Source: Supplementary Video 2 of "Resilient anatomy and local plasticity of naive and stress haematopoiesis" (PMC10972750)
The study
The authors develop antibody stains to image the steps of blood production in mouse bone marrow and map where stem cells, progenitors and their progeny lie, in steady state and after insults. They also film sorted cells in culture, away from the marrow.

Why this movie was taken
It is one of a set filming different stem and progenitor types around cell division. Here a single mouse haematopoietic stem cell (HSC; Lin− CD117+ Sca1+ CD48−), purified by FACS, is in liquid medium with thrombopoietin and stem cell factor. Cells were cultured for 12 h before imaging on a widefield microscope, one image every 15 min. Single panel; cells appear green, but the paper does not say what the green signal is. The overlaid lines are the tracked paths of the daughter cells, coloured by time (bar at lower right, blue early to red late); the tracks are already drawn in the first frame. The printed clock runs from 0 to about 8 h 45 min. Scale bar 20 µm; a grid is overlaid.

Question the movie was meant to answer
How do the daughter cells of an HSC behave, and where are they relative to each other, after division in culture?

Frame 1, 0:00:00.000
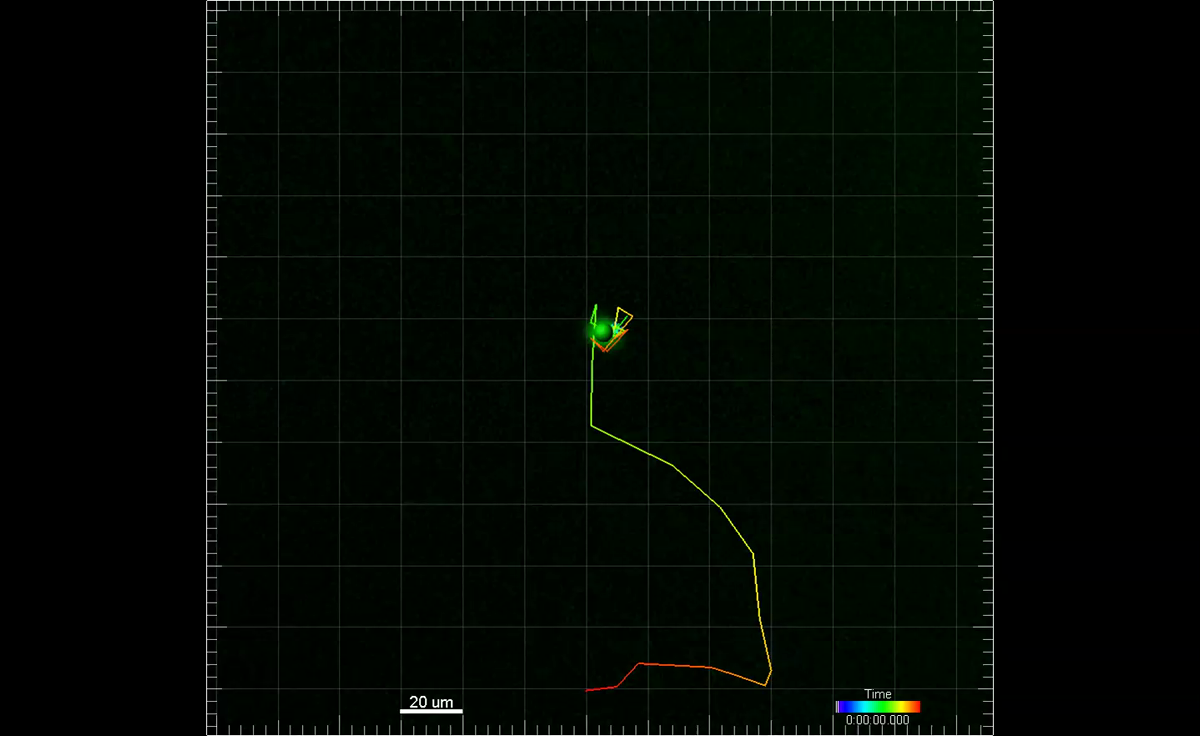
A haematopoietic stem cell sits alone in liquid medium, cut off from its marrow niche. In the marrow, HSCs are mostly quiescent, held near vessels and stromal cells that supply stem cell factor and CXCL12, and they divide rarely to renew themselves or yield progenitors. Here thrombopoietin, acting through Mpl, and stem cell factor, acting through CD117 (Kit), provide survival and proliferation signals without that scaffold. Because stroma, vessels and matrix are missing, the movie can probe whether sister cells stay together or part through their own adhesion and motility, although passive drift in liquid could also separate them.

The HSC has not yet divided: there is one compact signal, roughly 8 µm across, as expected for a small, non-adherent blood stem cell. Its smooth ball may partly be a tracking marker, so I would not read fine shape from it. After 12 h in cytokines it has probably left quiescence, but nothing here shows its cell-cycle phase, and the green signal's identity is unknown.

The tracks, drawn in advance, show one path confined near the starting point and another ending over 100 µm away. That suggests the sisters will separate, but the frames must show when, and how.

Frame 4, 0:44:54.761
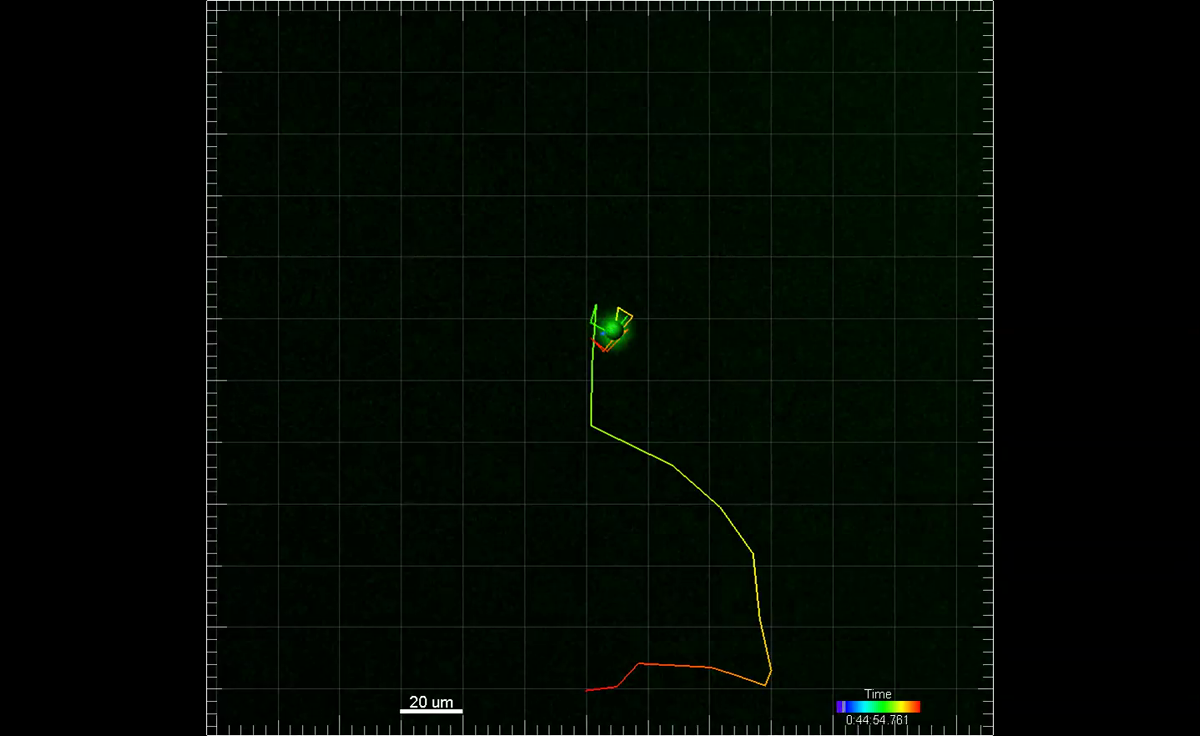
The HSC is still a single, undivided cell, and it is jostling in place rather than travelling. It shifts about 3–5 µm between images, less than its own diameter, and partly doubles back, so after 45 min it lies only 3–4 µm from where it began. HSCs in culture can crawl weakly by actin-driven protrusion, and Kit signalling from stem cell factor can promote motility in related cells. However, a loosely settled cell nudged by the medium would move much the same way, and with no neighbour for comparison the frames cannot separate the two.

The diffuse glow sits to one side of the smooth ball, on a side that changes between images. This strengthens the view that the ball is a tracking marker, with the glow coming from the cell. The cell may be changing shape, but an offset marker would look similar. No furrow or second cell appears, so any preparation for mitosis remains hidden.

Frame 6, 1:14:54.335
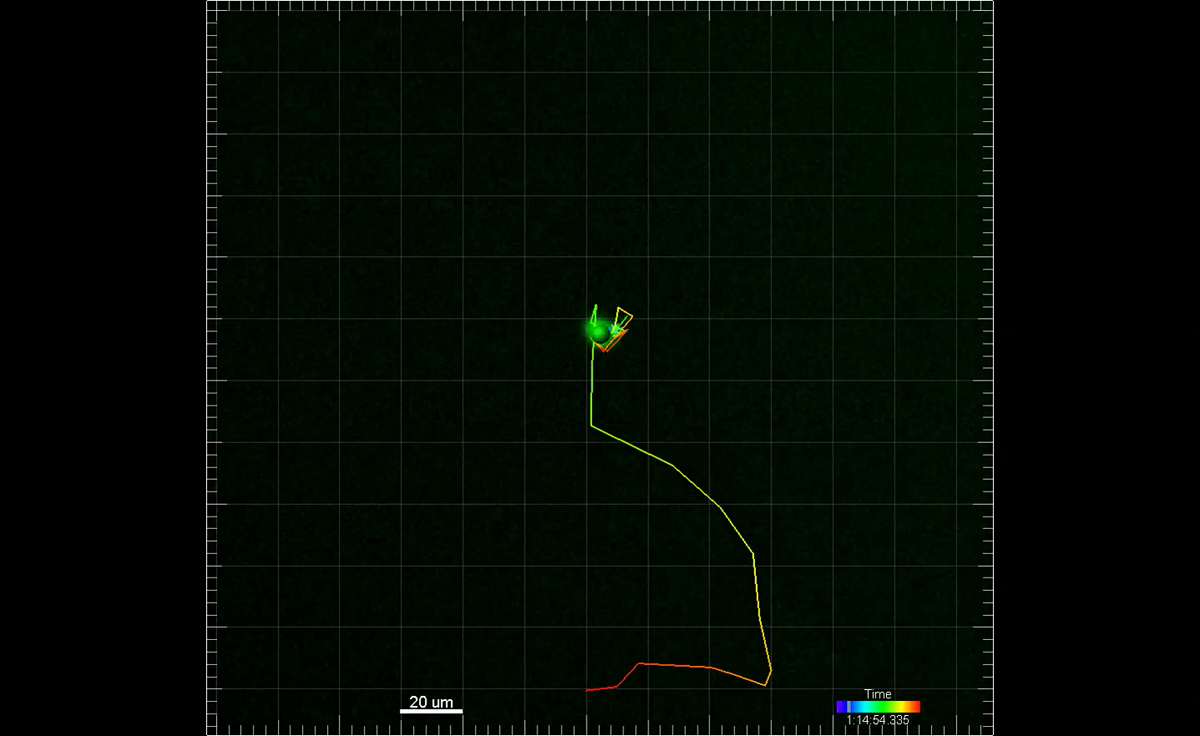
The HSC remains one undivided cell and still makes no headway. It first barely moves, about 1 µm in 15 min, then shifts 5–6 µm the opposite way in the next interval. This reversal averages about 0.4 µm/min, slow beside the several µm/min of migrating leukocytes in other work, although sampling every 15 min would hide faster back-and-forth steps.

The cell's glow switches sides with the reversal, now extending toward the side it has just moved to. It could be a forward protrusion, driven by actin and made as the cell repolarises. But the glow lay on the opposite side just before the move, so its offset did not predict direction, and a marker slightly trailing the cell would look the same. The pause followed by reversal shows no steady drift in the medium over this half hour, though it does not exclude brief nudges. No second cell or furrow is visible, so this is still the mother cell's behaviour, a baseline for her daughters.

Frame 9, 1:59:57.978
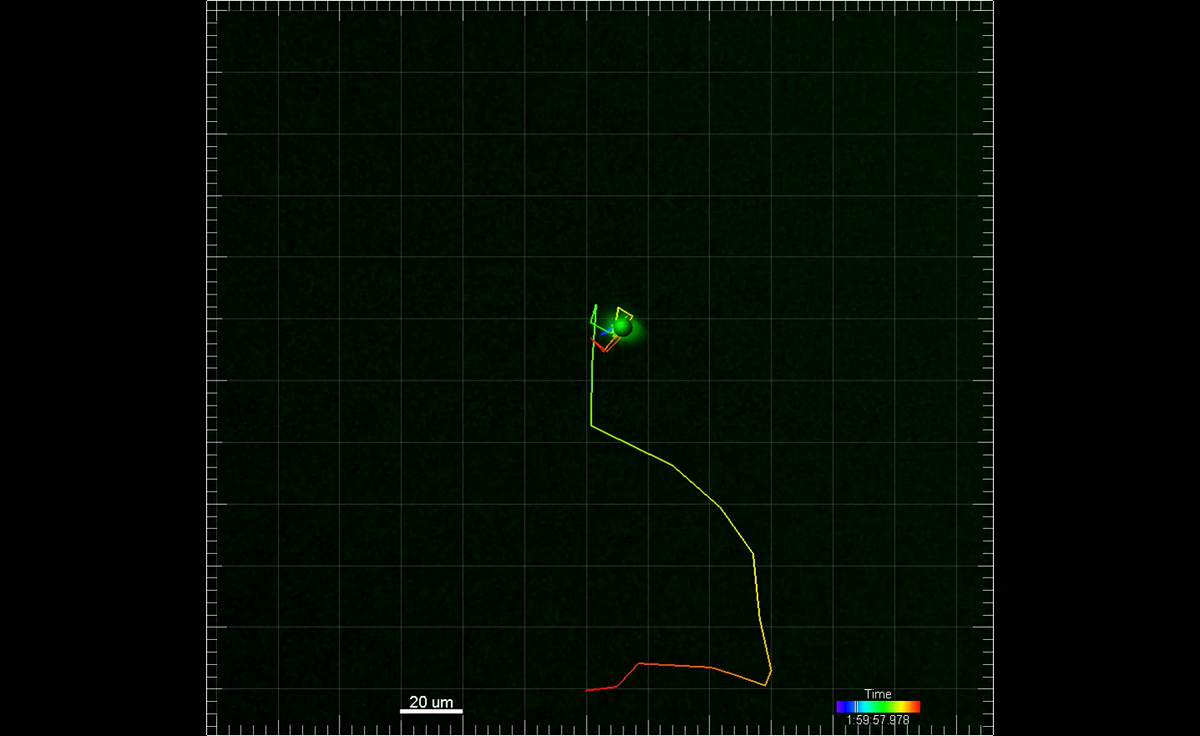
The HSC is still one undivided cell, now shifting slowly across its small home area. It moves about 4 µm, nearly stalls, then moves another 4 µm the same way. The net shift of 7–8 µm in 45 min, roughly one cell diameter, averages under 0.2 µm/min and does not amount to sustained migration.

The cell's glow swings to the side it is heading for and stays there through the stall and the second step. That weakly favours a polarised cell, perhaps with actin-driven protrusion on its leading side before it advances. However, the glow lay on the opposite side before the first step, and a tracking marker lagging behind the cell would give the same offset, so no leading edge is established. Intermittent flow in the medium also remains possible.

The persistent glow is not a second cell: it stays joined to the single signal, with no furrow. The cell may be preparing to divide, but nothing here shows its cycle phase.

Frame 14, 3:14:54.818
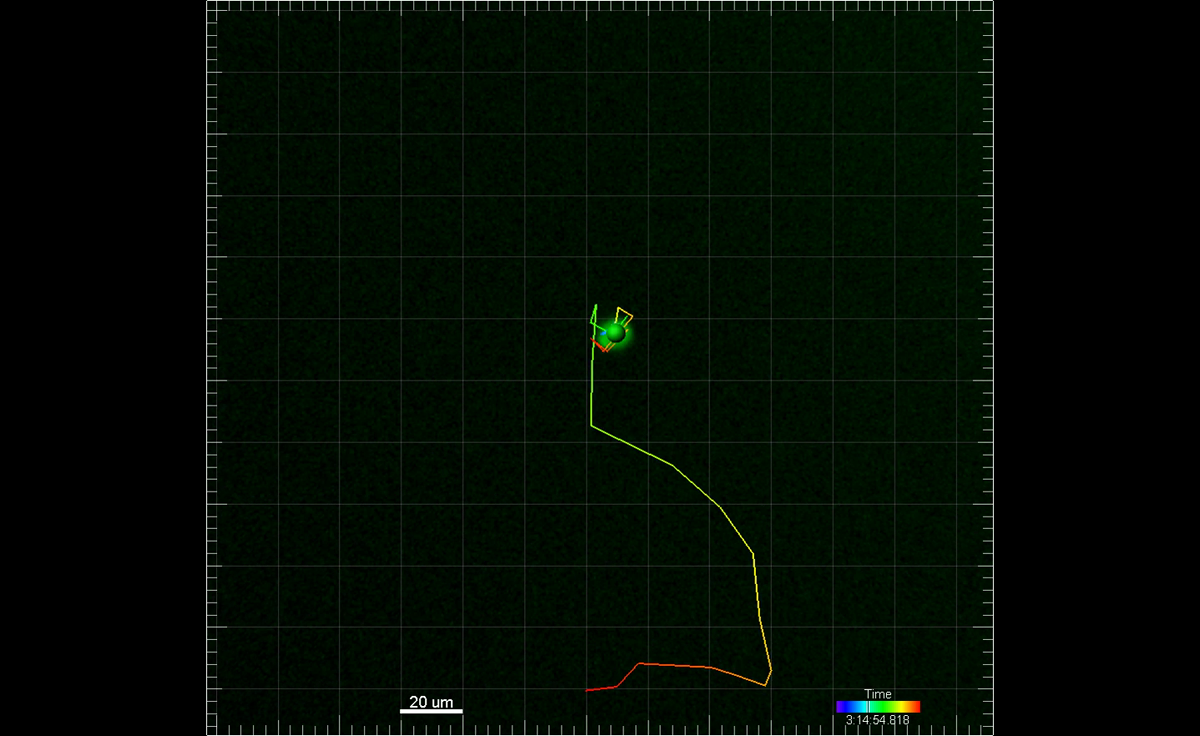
The HSC is still one undivided cell, and it is settling down: its shifts shrink from about 4 µm at the start to 3, 2.5 and finally about 1 µm per 15 min. The early moves largely cancel, leaving it only about 3 µm from where it was 75 min ago.

The first step runs away from the side where the cell's glow extended, and the next leaves the glow partly behind. This weakens my earlier suggestion that the glow marked a polarised, leading side.

By the end the glow surrounds the marker more evenly, so the cell looks rounder as well as quieter. Cells entering mitosis commonly do this, as they loosen adhesions and stiffen their actomyosin cortex into a sphere, so the HSC may be approaching division. A calmer medium or a better-centred marker could explain it equally well. The late pause is also brief, and earlier near-stalls ended in renewed movement. No furrow or second cell is visible.

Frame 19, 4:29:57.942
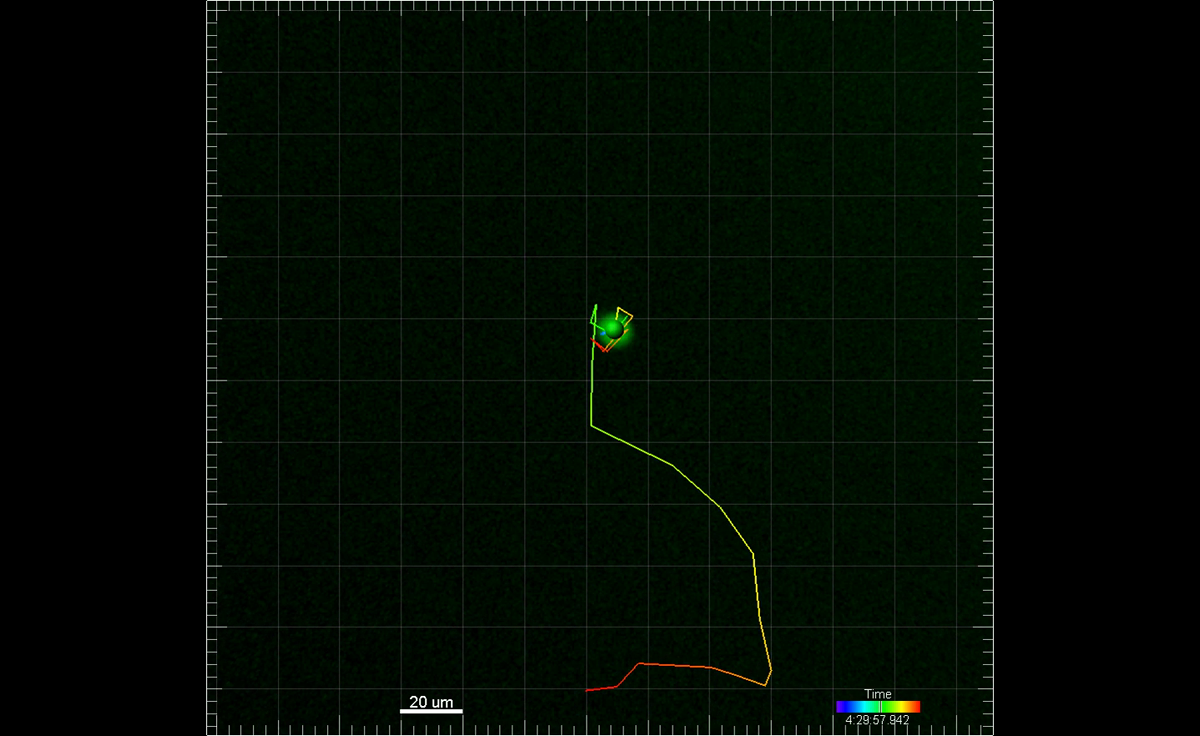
The HSC is still one undivided cell, and it has resumed its jostling. It moves about 3.5 µm out, returns almost to where it was, barely shifts, then makes another outing of similar size and comes most of the way back. After roughly 15 µm of travel in 75 min, it ends only 1–2 µm from its starting point. Repeated return suggests a cell confined to one spot, perhaps loosely attached to the dish and wobbling around that contact, or simply resting in a patch of medium with little net flow.

The earlier quiet, rounder phase now looks like another pause rather than mitotic entry: movement resumed by the next image, and more than an hour has passed without division, longer than mitosis usually takes in mammalian cells.

At the end the glow reaches past the marker on two opposite sides. The cell could be starting to elongate before cleavage, but this is one faint image with no furrow. The time-coded tracks suggest the daughters' paths part soon.

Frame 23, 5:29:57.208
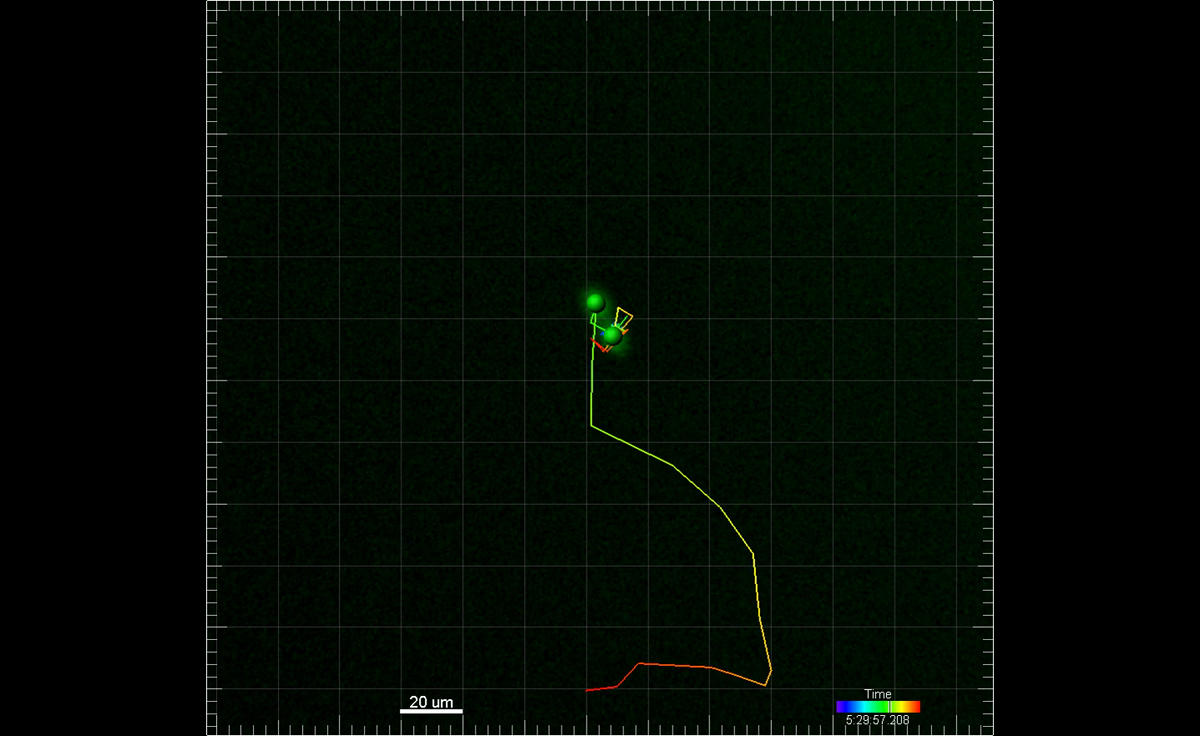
The HSC has divided. It is still one cell at 4:45 and two at 5:00, so cytokinesis fell within a single 15 min gap and the furrow went unrecorded. This comes about 17 h into culture. In other work, cultured mouse HSCs rarely entered cycle before 24 h and first divided at about 40 h on average, with different cytokines (PMC3672217), so this cell had probably left G0 before or soon after sorting.

The daughters start about 8 µm apart, centre to centre, roughly touching, then widen to 9 and 12 µm. The glow around each drops at once to a little over half the mother's and is nearly equal in the two, as expected if the cell's labelled contents were shared about evenly between smaller cells. Meanwhile the line joining them turns by about 50° per image in the same direction, as if they pivot around each other, perhaps while a midbody bridge still tethers them. Separate crawling or flow could also do this, and swapped identities would change the reading. By the tracks, one sister moves about 6 µm per interval while the other slows from 5 to 3 µm, settling where the mother sat. An equal share of the glow says nothing yet about their fates.

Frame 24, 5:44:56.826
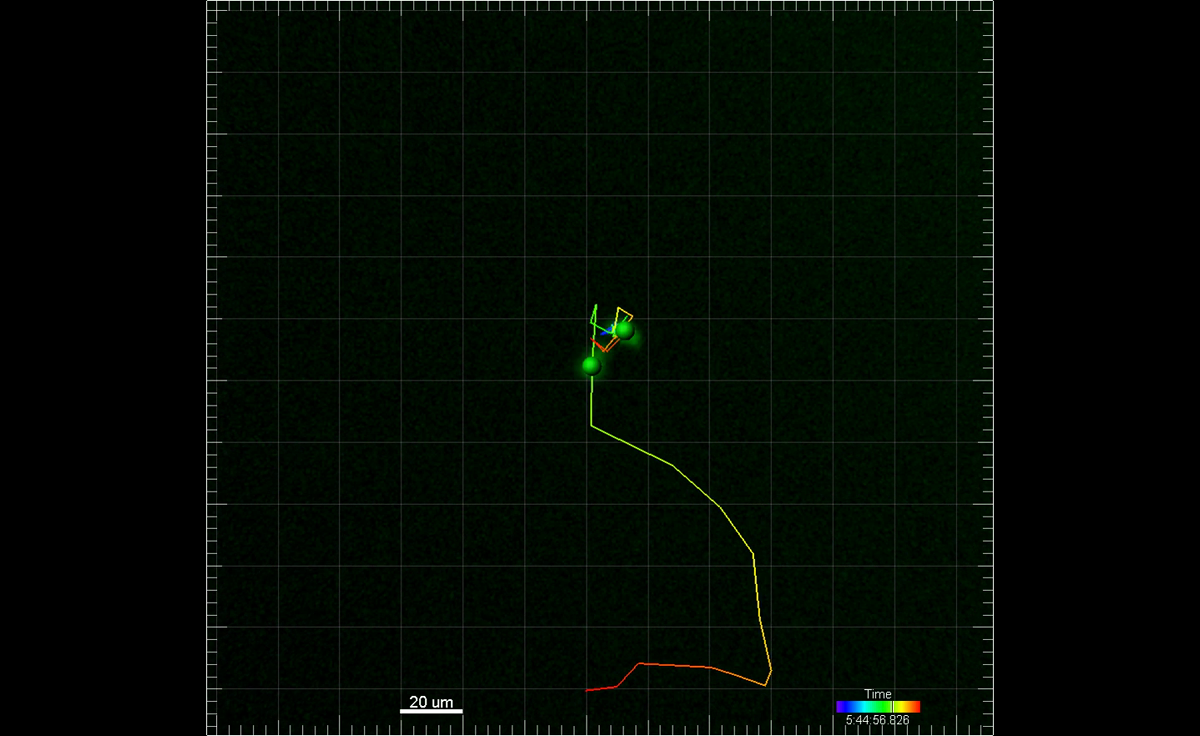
The sisters are now pulling apart: their centres lie about 16 µm from each other, up from about 12, so their bodies probably no longer touch. As tracked, one daughter covers about 20 µm in 15 min, more than three times its previous step, passing her sister to reach her other side. The other shifts only 4–5 µm and stays in the mother's home area. Their displacements differ in direction, so uniform flow cannot account for both, but active crawling or local currents could.

On these tracks the line joining the sisters swings back by about 110°, which weakens my earlier idea of a steady pivot around a midbody. However, the cells look alike, and swapping their identities would give two moves of about 12 µm and a turn continuing the same way. A thin bridge could persist unseen, but nothing here shows one.

One strongly motile sister is therefore not yet secure, and asymmetric fate even less so.

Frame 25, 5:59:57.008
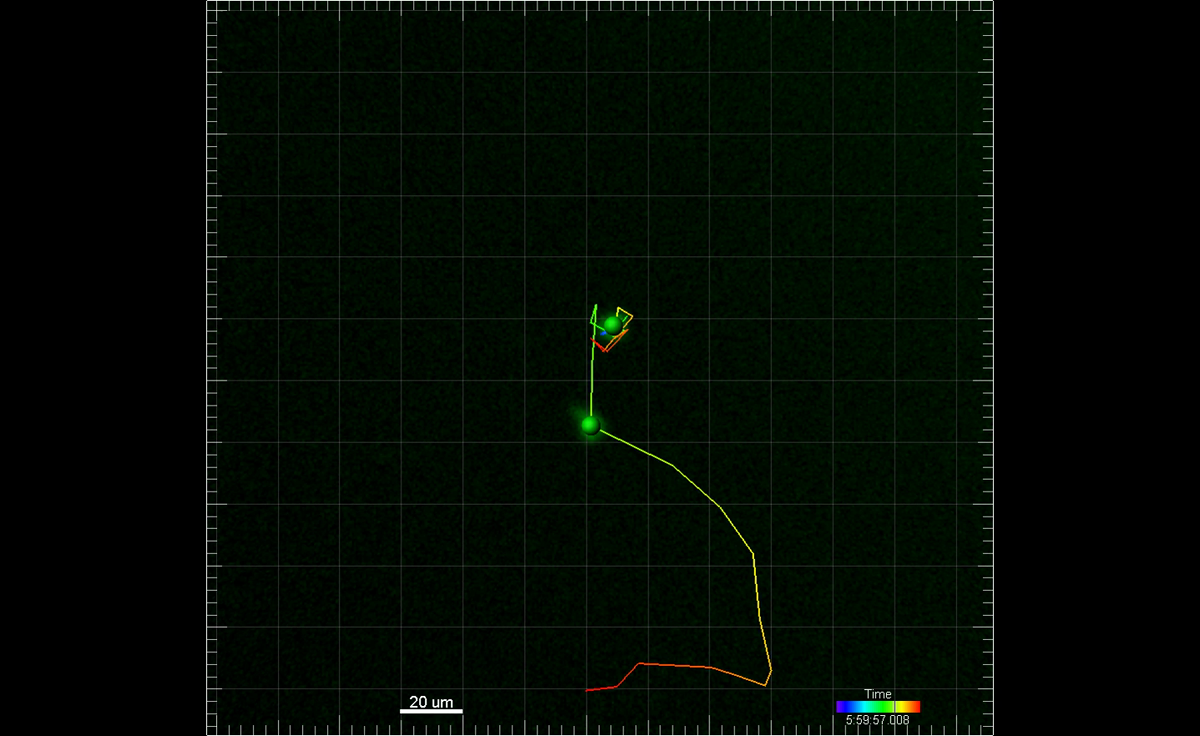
The sisters have now clearly separated: their centres lie about 33 µm apart, twice the distance 15 min ago and roughly four cell diameters. One daughter moves another 19–20 µm, almost straight on from her previous step, at about 1.3 µm/min. The other shifts only about 4 µm, in a different direction, and stays in the mother's home area, moving much as the mother did. Swapping identities over this interval would require much longer moves, and the straight continuation also favours the earlier tracking.

Two matching steps suggest directed travel, probably actin-driven crawling. The mobile daughter's glow extends partly behind her, which could be a trailing tail like a leukocyte's uropod, though marker offset could mimic it. Flow carrying an unattached cell past a better-anchored sister remains possible.

Abscission is probably complete, since a midbody bridge would now have to span this gap, but the cut itself was not seen. The sisters' behaviour differs; their fates remain unknown.

